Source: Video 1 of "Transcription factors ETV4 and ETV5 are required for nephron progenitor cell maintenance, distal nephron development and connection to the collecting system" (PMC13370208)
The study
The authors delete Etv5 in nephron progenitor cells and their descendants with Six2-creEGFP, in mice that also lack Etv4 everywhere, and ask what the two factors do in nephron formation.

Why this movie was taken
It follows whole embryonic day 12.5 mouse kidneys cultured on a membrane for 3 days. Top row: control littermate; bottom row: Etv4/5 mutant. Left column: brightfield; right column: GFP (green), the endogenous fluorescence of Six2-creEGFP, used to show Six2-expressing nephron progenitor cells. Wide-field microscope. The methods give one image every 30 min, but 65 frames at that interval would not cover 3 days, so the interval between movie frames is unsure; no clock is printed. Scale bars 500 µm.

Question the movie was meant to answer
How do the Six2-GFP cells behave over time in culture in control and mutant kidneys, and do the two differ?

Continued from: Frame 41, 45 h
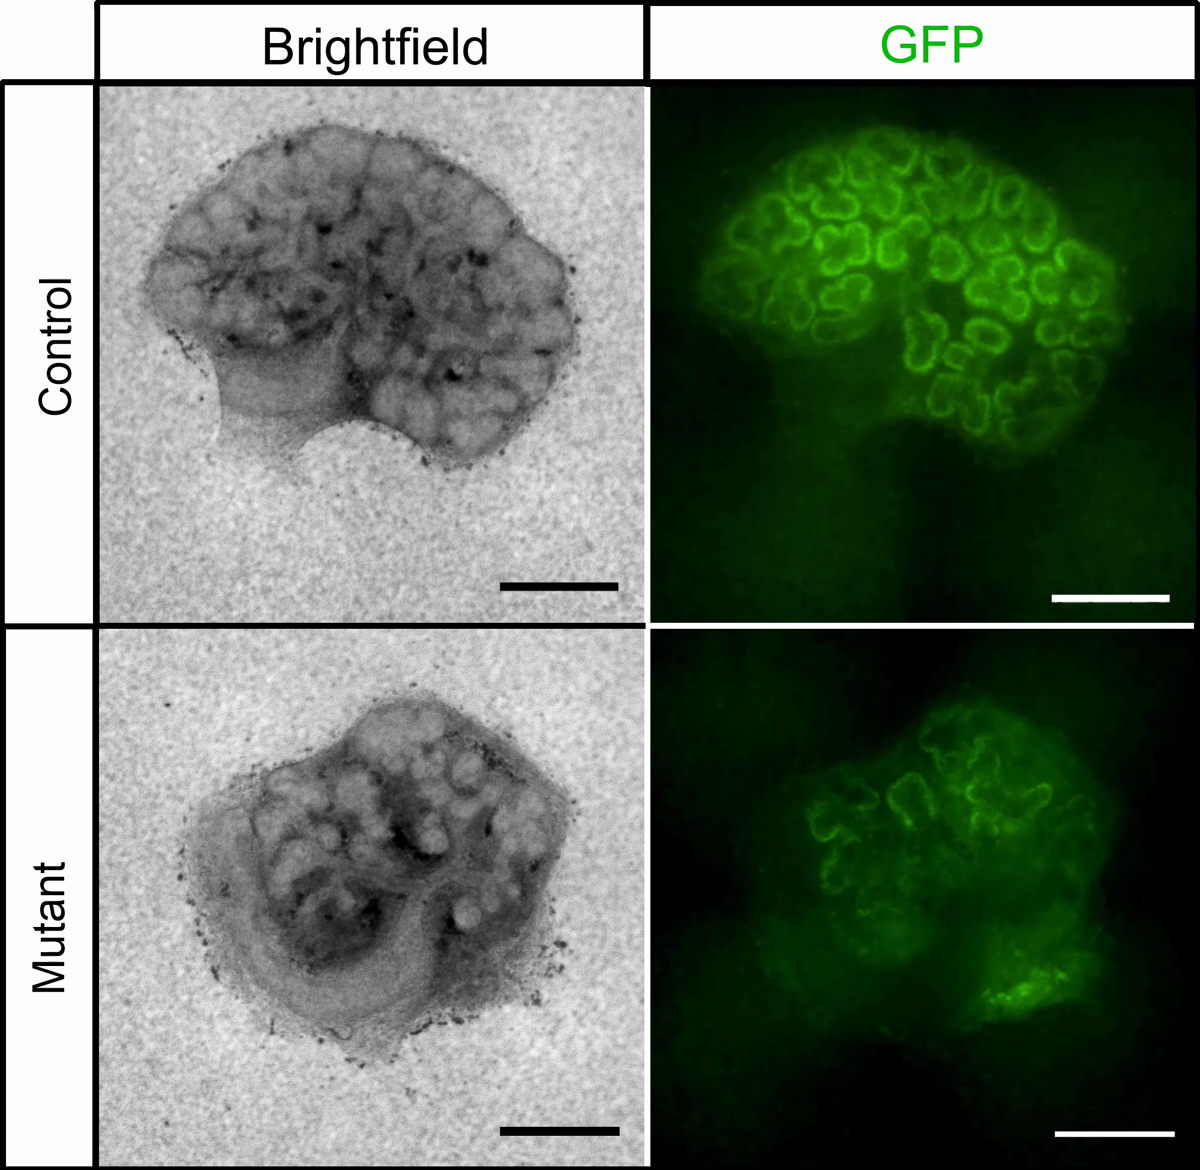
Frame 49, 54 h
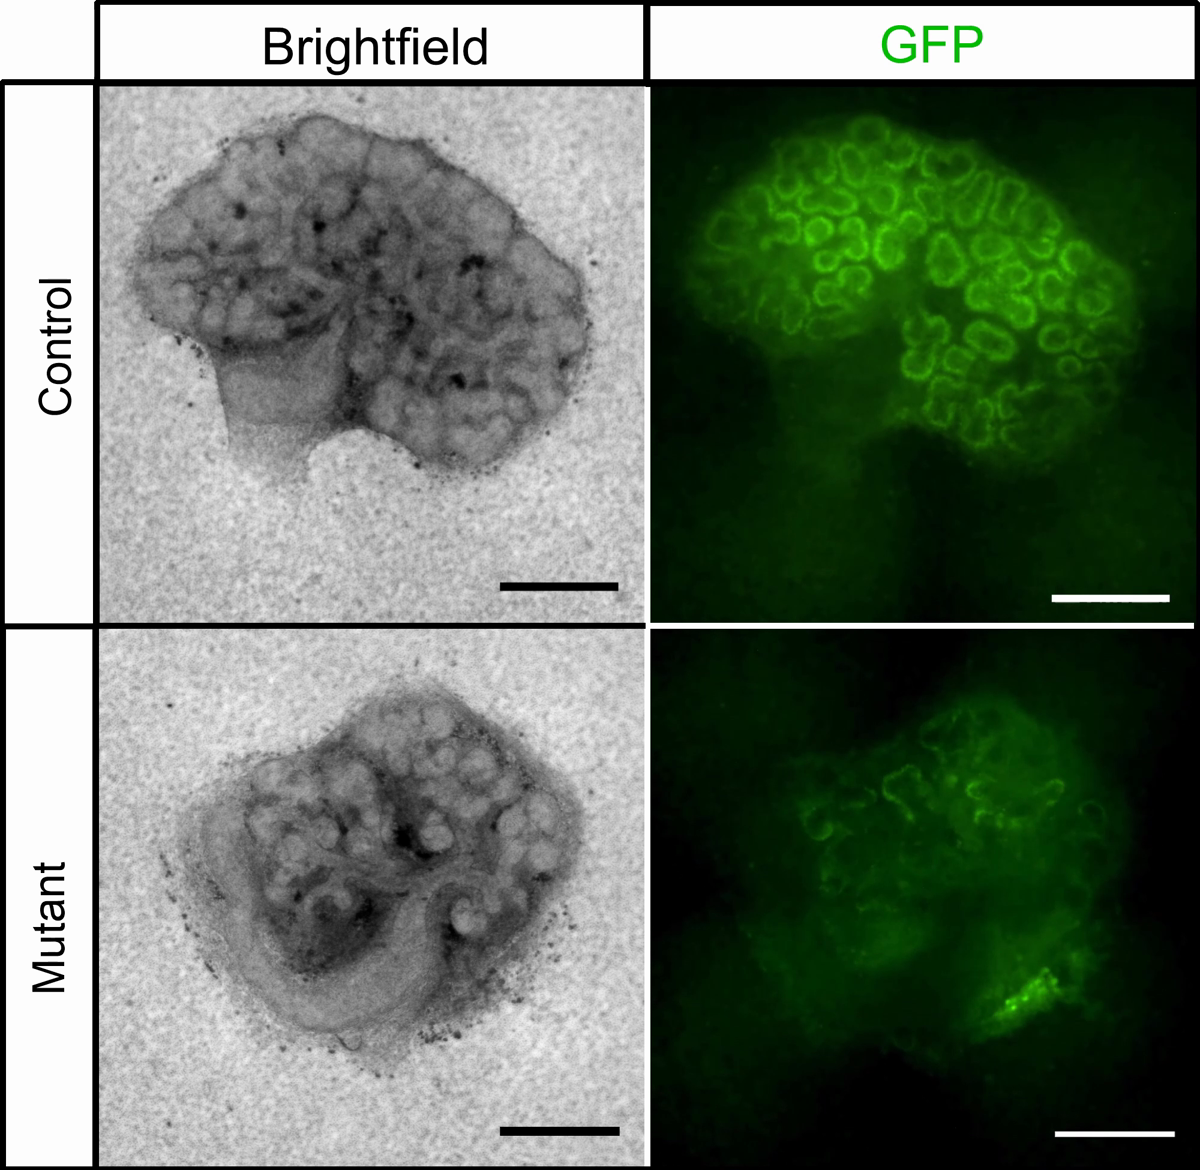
Mutant tips are losing most of their remaining progenitors. The arch-shaped cap thins to an open, angular outline, the arcs beside the ureter shrink to one small hook and fragments, and the large outer domain is reduced to short segments over haze. The decline is gradual, which fits failed renewal better than a sudden collapse. Meanwhile, rounded pale bodies about 100 µm across become slightly more numerous and more distinct in brightfield where GFP has faded. Some sit in the crooks of the branching ureteric tree, and a curved band arches over one beside the trunk. New renal vesicles form beside and beneath bud tips, so at least some are probably early nephron epithelium, which makes commitment more likely as one fate; bare ureteric tips could look similar. The edge patch condenses into a compact streak, still without caps, so its brightness is poor evidence of a working niche.

Control progenitors continue to be shared among new tips: a lobed central cap resolves into a ring and an elongated cap, and outer caps become smaller and more numerous. The control's area grows by about a tenth and the mutant's by about 7%, so mutant tissue still spreads as its caps vanish; ureter and edge cells supply part of that.

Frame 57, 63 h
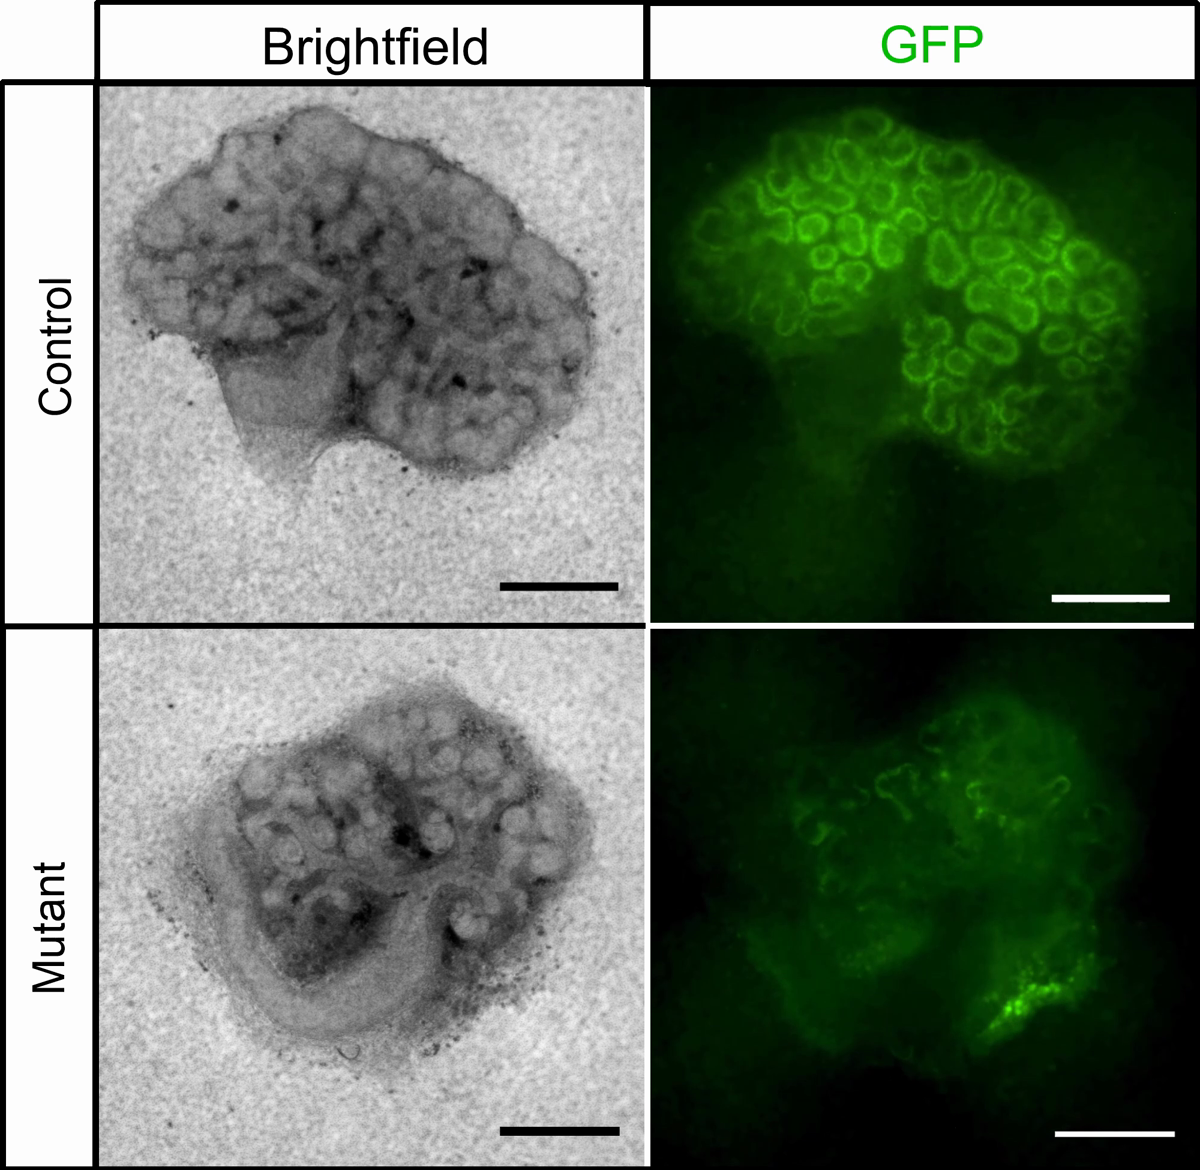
Control progenitors still hold their niche over most of the kidney. Central and outer tips keep continuous Six2-GFP bands, and a few caps near the ureteric side round up into more clearly separate rings, while the pole away from the ureter remains faint and fragmentary. Most caps keep their shape and the explant widens by only about 3%, but the movie holds one image from about 58 to 62 h, so this is not evidence that branching slows: over the remaining steps, growth matches the earlier pace. Renewal probably still offsets commitment.

In the mutant, the few remaining progenitors dwindle further. The angular cap becomes a fainter, more broken outline, and the neighbouring arcs are reduced to dots and a small hook. Rounded bodies nevertheless persist in brightfield, some now showing an inner curve or a paler centre. Such shaping would suit maturing nephron epithelium, and so early commitment, but ureteric tips are not excluded.

The edge patch, which I described as condensing at 54 h, now spreads into separate bright grains. That suggests scattered or dying cells, possibly autofluorescent, rather than a reserve of capping progenitors.

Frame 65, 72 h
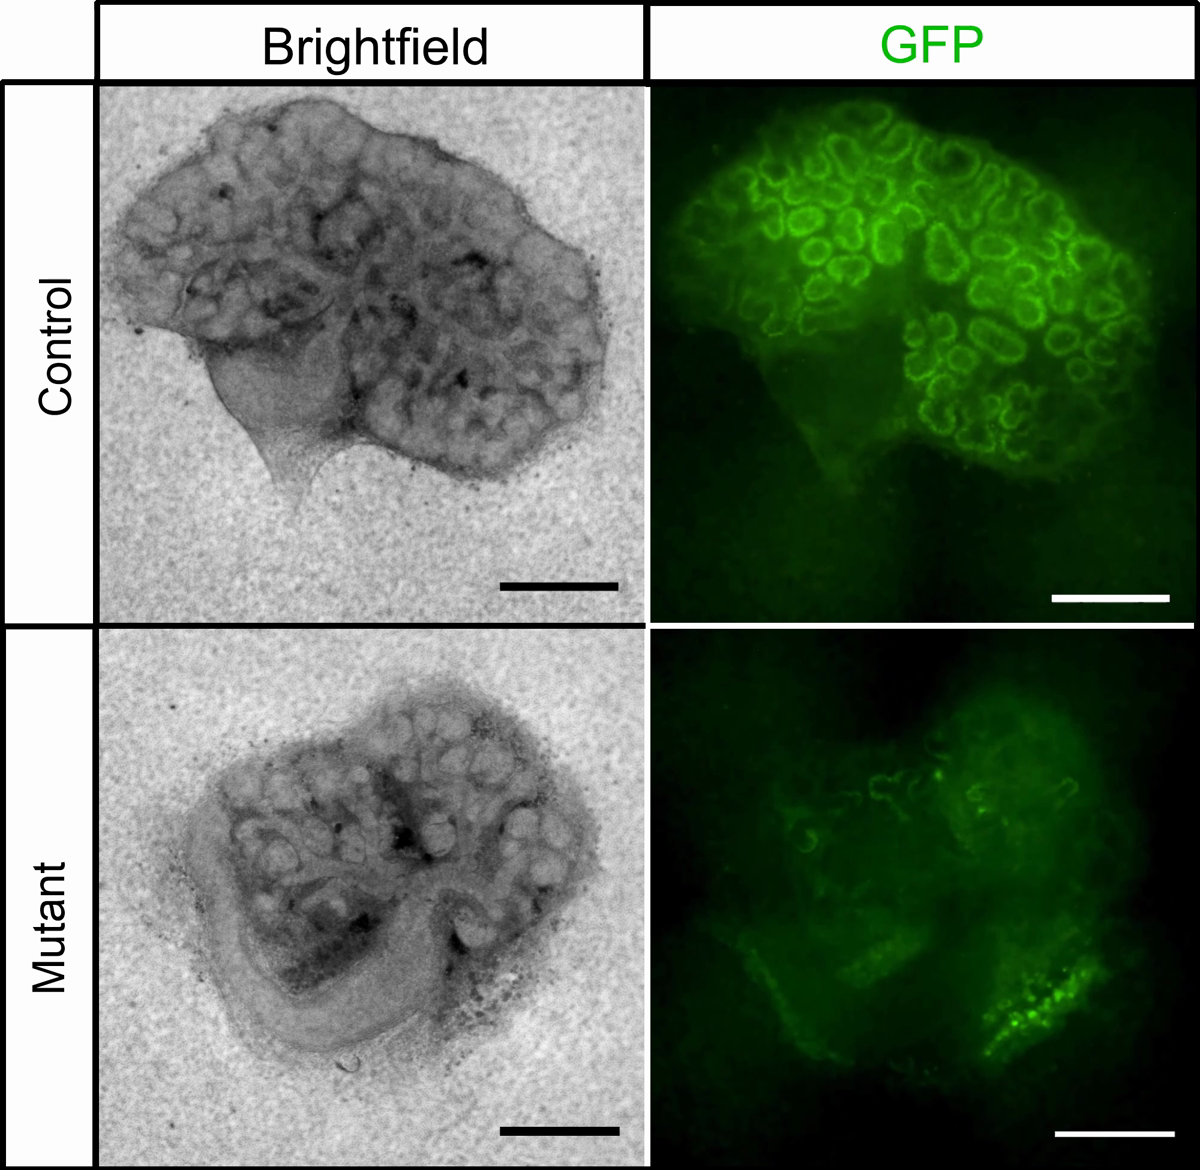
Control progenitors still cap most tips after three days. Several caps near the outer edge stretch, open or dent, a long cap near the centre lengthens into a scalloped oval, and the explant widens by about 4–5%, so branching tissue is still growing, although flattening may contribute. The pole away from the ureter is the exception, with dim, broken bands.

Mutant progenitors are nearly gone from the tips. The angular cap breaks into a faint squiggle and its neighbours fade to specks and a small hook, while rounded bodies persist in brightfield beside a clearly branched ureteric tree and the outline notches between two lobes. The mutant still widens by a few per cent, helped by its ureter and spreading edge. Tissue therefore survives and reshapes after progenitor loss, so early commitment remains plausible but unproven.

The bright grains spread along a ragged, granular margin, a thin line brightens along the outer edge of the ureter, and a fainter oblong patch coincides with dark, dense tissue in the pole that the ureter wraps. None of these caps tips, so autofluorescent dying or edge cells are likelier than progenitors. Overall, without ETV4/5, progenitors cap tips late and incompletely, then fail to persist.

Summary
A kidney grows by keeping Six2-expressing nephron progenitors on its ureteric tips. The progenitors support branching, and the bud signals back to balance their renewal against commitment. Times below are nominal, because the frame interval is uncertain and one image is held from about 58 to 62 h.

At 0 h control progenitors already form continuous caps. As tips divide, caps indent and split (clear by 18–36 h), giving many smaller rings by 54 h. Most persist at 72 h, when the explant is about twice its starting width, but caps at the pole away from the ureter dim from 27 h and are fragmentary by 54 h, so even the control does not hold every cap.

Mutant progenitors start abundant but spread between few clear tips. They partly sort into rings by 18 h, thin to arcs by 36 h, shrink to fragments by 54 h and are nearly gone from tips at 72 h, when cap outlines cover about a third of their 18 h area while the control's cover about 40% more. The mutant widens about 1.5-fold, partly through the ureter curled around one pole and a spreading edge, yet its rounded epithelial-looking bodies persist. Without ETV4/5, progenitors probably cap late and fail to renew; their fate is unresolved.

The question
Yes, the two differ. Most control Six2-GFP cells stay on tips and are shared among new ones, whereas mutant cells begin less organised, cap tips incompletely and then progressively disappear from them. The 0 and 18 h frames show the difference in organisation, and 36, 54 and 72 h show the loss.

The movie answers clearly for these two explants, but only partly for the system. It shows one kidney per genotype, wide-field GFP cannot follow single cells, and fading cannot separate commitment, death, failed renewal or reduced Six2-driven expression. Because Etv4 is missing everywhere, a bud contribution also remains possible. Both routes have precedents: loss of bud WNT11 disperses progenitors and exhausts them early (PMC6281319), and MAPK/ERK activity within the nephron-forming mesenchyme is needed to keep the niche intact (PMC9102746).

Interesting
First, rounded bodies become distinct in mutant brightfield as nearby GFP fades (36–54 h), some in the crooks of the ureteric tree where nephrons normally arise. They could be nephron vesicles formed by early commitment, or bare ureteric tips. The study's other video shows nephron epithelium in a stained mutant kidney, so mutant progenitors can become nephrons. Confidence is high that the bodies persist, moderate to low on identity. Stain for LHX1, JAG1 and cytokeratin, with Six2-Cre lineage tracing and cleaved caspase-3.

Second, tips lose progenitors unevenly: a mutant arch-shaped cap outlasts much of the neighbouring large outer domain, and one control pole fades. Local niche signals, starting cap size, flattening or, in the mutant, incomplete Etv5 deletion could explain this. Confidence is moderate, since focus and thickness vary. Combine 3D imaging with Etv5 transcript and EdU measurements per tip.

Third, a margin beside the mutant ureter, dim and outside the progenitor field at 0 h, brightens by 27 h and becomes granular without capping tips (36–72 h). It may hold dying, autofluorescent cells or, less likely, stranded progenitors. Confidence is high that it differs from caps, low on cause. Test with anti-SIX2, death markers and a second emission channel, in several explants.

